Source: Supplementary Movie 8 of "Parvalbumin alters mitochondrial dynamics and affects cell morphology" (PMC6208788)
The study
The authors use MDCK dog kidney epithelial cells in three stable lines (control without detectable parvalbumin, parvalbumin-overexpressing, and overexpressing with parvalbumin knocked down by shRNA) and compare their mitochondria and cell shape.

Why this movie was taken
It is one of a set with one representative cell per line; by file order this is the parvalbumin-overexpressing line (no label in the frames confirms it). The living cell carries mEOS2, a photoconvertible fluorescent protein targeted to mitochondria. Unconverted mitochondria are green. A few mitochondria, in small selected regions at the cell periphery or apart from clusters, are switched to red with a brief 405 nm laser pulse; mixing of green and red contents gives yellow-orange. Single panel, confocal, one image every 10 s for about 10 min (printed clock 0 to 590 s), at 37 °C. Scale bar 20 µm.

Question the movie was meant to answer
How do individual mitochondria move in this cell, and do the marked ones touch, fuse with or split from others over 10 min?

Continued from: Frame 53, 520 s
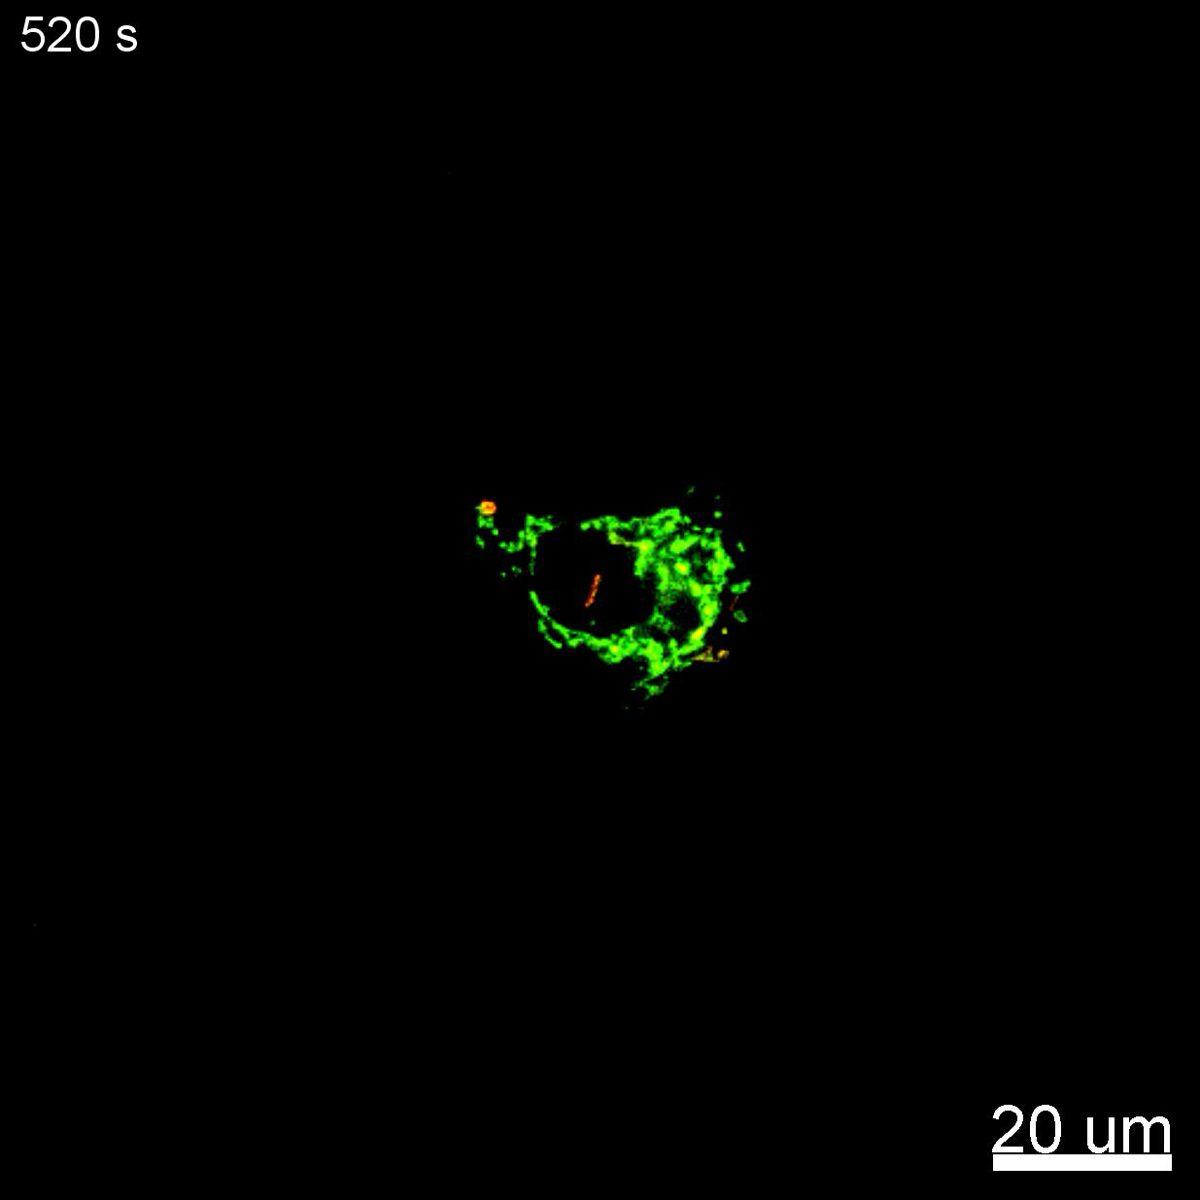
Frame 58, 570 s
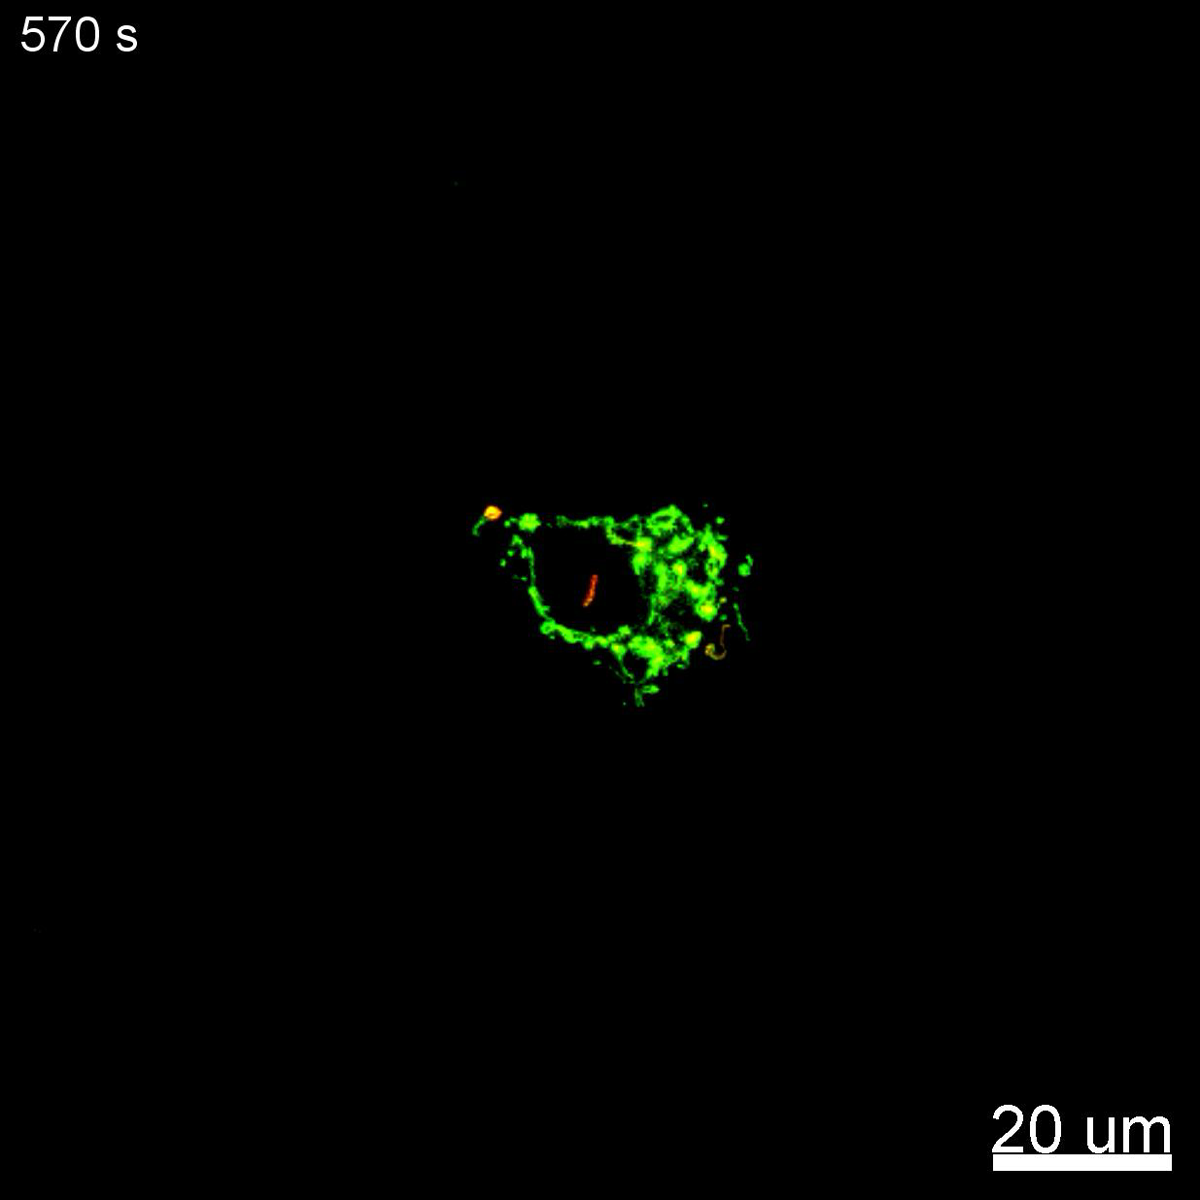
The marked group beside the dense cluster has strengthened the case that its contents mixed. It folds from a branched patch into an arch, then lies clear of the cluster from 550 s as a compact body, a ring at 560 s and a thin hook at 570 s, with a gap just under 1 µm. Mixed mEOS2 runs evenly along the hook, so overlap with the cluster can no longer explain the signal. A fusion followed by fission would produce this, although two closely paired strands remain possible. The separate converted strand is no longer distinct, perhaps through loss of focus.

The lone marked body moves about 1 µm toward the network, but its signal shifts toward unconverted mEOS2 at 540–550 s, back at 560 s and forward again at 570 s. That reversal fits unmarked mitochondria overlapping it, including a thread now trailing from it without visible converted protein.

The ring closes in steps along the nuclear edge between about 540 and 560 s, again favouring reversible gaps. The upper mixed tubule is fainter than at first but keeps its mixture, and no converted spot has re-emerged from it in 4 min, so fusion there stays likely. The nuclear rod stays converted.

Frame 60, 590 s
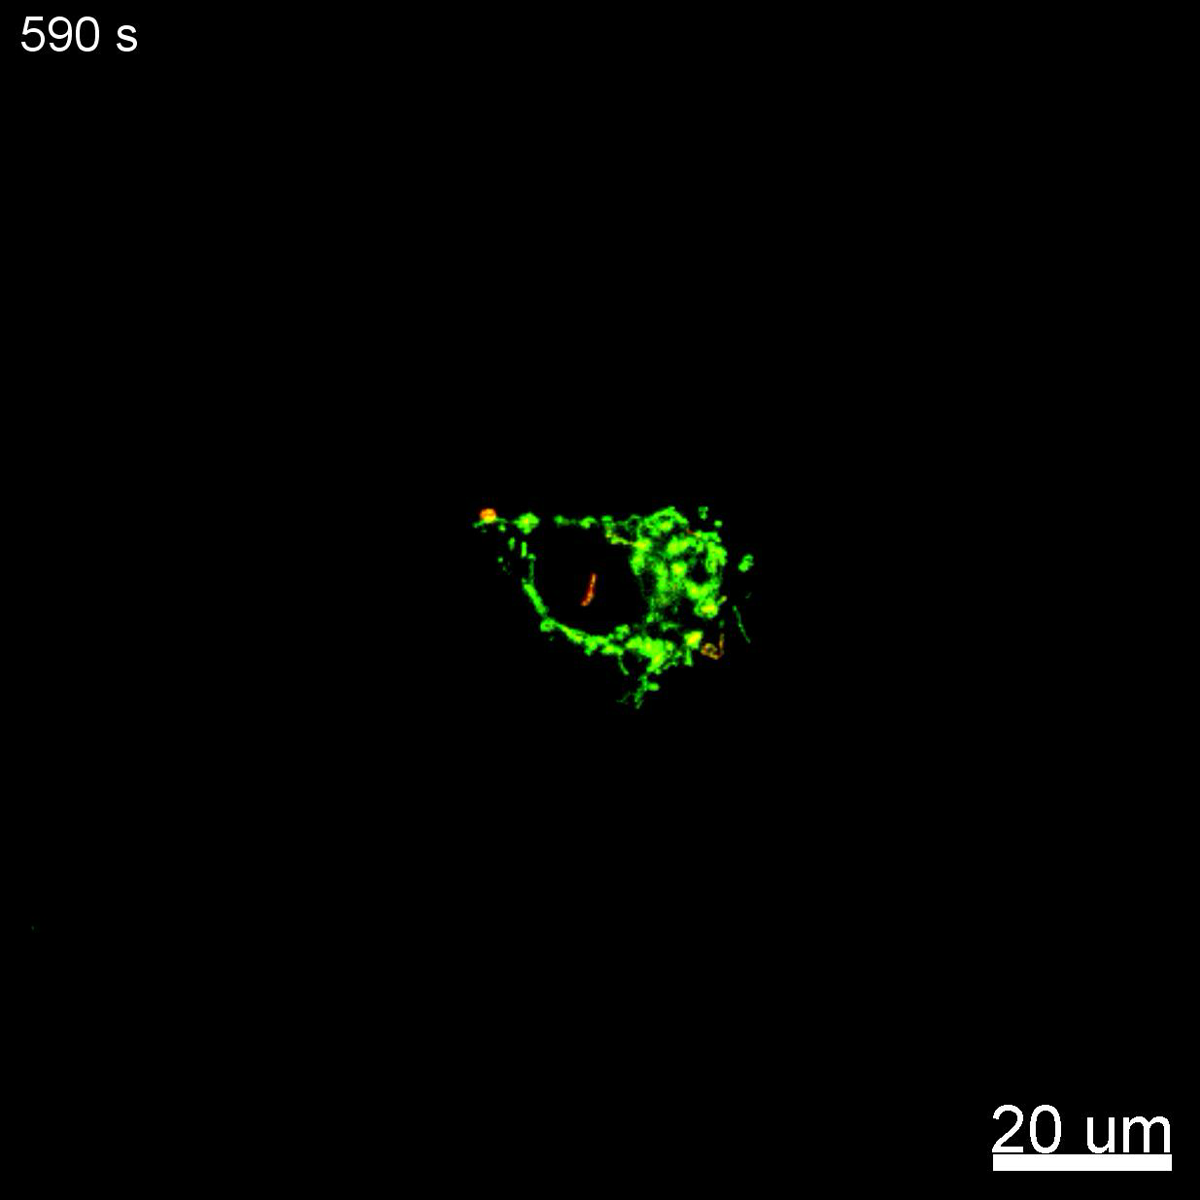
The marked group beside the dense cluster keeps its mixed mEOS2 while its lower end curls from a hook into a small loop by 590 s, again lying close against the cluster, so mixing outlasts another shape change. This remains a strong case for fusion, though its matrix is not proven continuous.

The lone marked body briefly tapers toward the network's tip at 580 s, then draws back about 1 µm and is compact and more strongly converted at 590 s, with an unmarked thread running beneath it to the tip. If it had fused with that thread, the converted protein should have stayed diluted; contact or overlap fits better. The nuclear rod stays converted, and a gap reopens in the ring near the pair, through separation or focus.

Over 10 min, then, this cell's mitochondria move and touch often, but contact rarely leads to detectable mixing. Two lasting mixtures, in this group and in the upper network, make fusion probable; the marked pair's own merger remains plausible, and no fission is secure. One cell cannot show whether parvalbumin causes this; that needs the control and knockdown lines.

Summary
This epithelial cell keeps most mitochondria in a ring around the nucleus, with dense clusters on one side. They are probably moved by microtubule motors, joined by mitofusins and OPA1, and divided by Drp1, though none of these proteins is visible here. Photoconversion, evident by 20 s, marked three groups and partly marked one compact mitochondrion at the edge of a box, letting matrix mixing be followed.

The marked peripheral pair moved inward in bursts, notably between 60 and 80 s. An unmarked tubule reached toward it at 130–140 s at about 0.3 µm/s, but their contact produced only temporary mixed signal. The pair met by about 280 s and travelled as one compact body from 330 s, ending about 5 µm inward of the inner member's starting place. The rod over the nucleus changed length but kept its converted mEOS2, whereas its small neighbour reached the upper network and was replaced by lasting mixed signal between 320 and 330 s. The group beside the dense cluster became a tubule by 450 s, gained lasting mixed signal from 490 s, and lay clear of the cluster from 550 s. The ring's gaps repeatedly opened and closed.

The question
The movie answers this partly. It clearly shows that individual mitochondria move differently: the peripheral pair travels in bursts and reverses (80, 250, 460 and 590 s), while the nuclear rod hardly leaves its place. Marked mitochondria clearly come very close to, or overlap, unmarked ones. Fusion is probable for the group beside the dense cluster (490–590 s), whose converted share falls from about 0.65 to 0.5 and stays there while the nuclear rod holds near 0.7. It is also probable for the nuclear rod's small neighbour (320–590 s), whose converted spot vanishes without loss of total converted signal and never re-emerges. It is plausible within the marked pair (280–380 s). No fission is secure: apparent breaks often reverse or could reflect focus. The best candidate is an unmarked side branch that parts from the ring's tubule at 120 s and then moves separately, though it may only have been touching. A single optical plane and 10 s intervals, with some early images repeated, limit all these calls, and one cell cannot reveal parvalbumin's effect.

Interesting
Close approach usually ended without detectable matrix mixing, especially around the lone body (160–190, 440 and 490–590 s) and where the marked strand crossed a round mitochondrion (230–250 s). Fusion competence, not encounter, might be limiting. In HeLa cells, touching mitochondria can even couple electrically without mixing matrix proteins (PMC3981180), so absence of mixing does not exclude every kind of connection. I am fairly confident about the reversals, but not about true membrane contact. Fast volumetric imaging with an outer-membrane marker and a photoactivatable matrix protein, compared across the three lines, would test this.

The marked pair became a ring-like body just under 2 µm across by 370–380 s, and an unmarked ring appeared near the network at 460 s. Self-fusion, curling or mild stress, including light exposure, could make such rings. The shapes are moderately clear, the cause unknown. Super-resolution imaging, a membrane-potential dye and lower light doses would help.

The nuclear rod stayed near its site, still converted, while the peripheral organelles travelled. It might be confined in a nuclear groove or tethered above or below the nucleus. Its persistence is clear; confinement is a guess. Z-stacks with nuclear-envelope and microtubule labels, then microtubule depolymerization, could separate these possibilities.

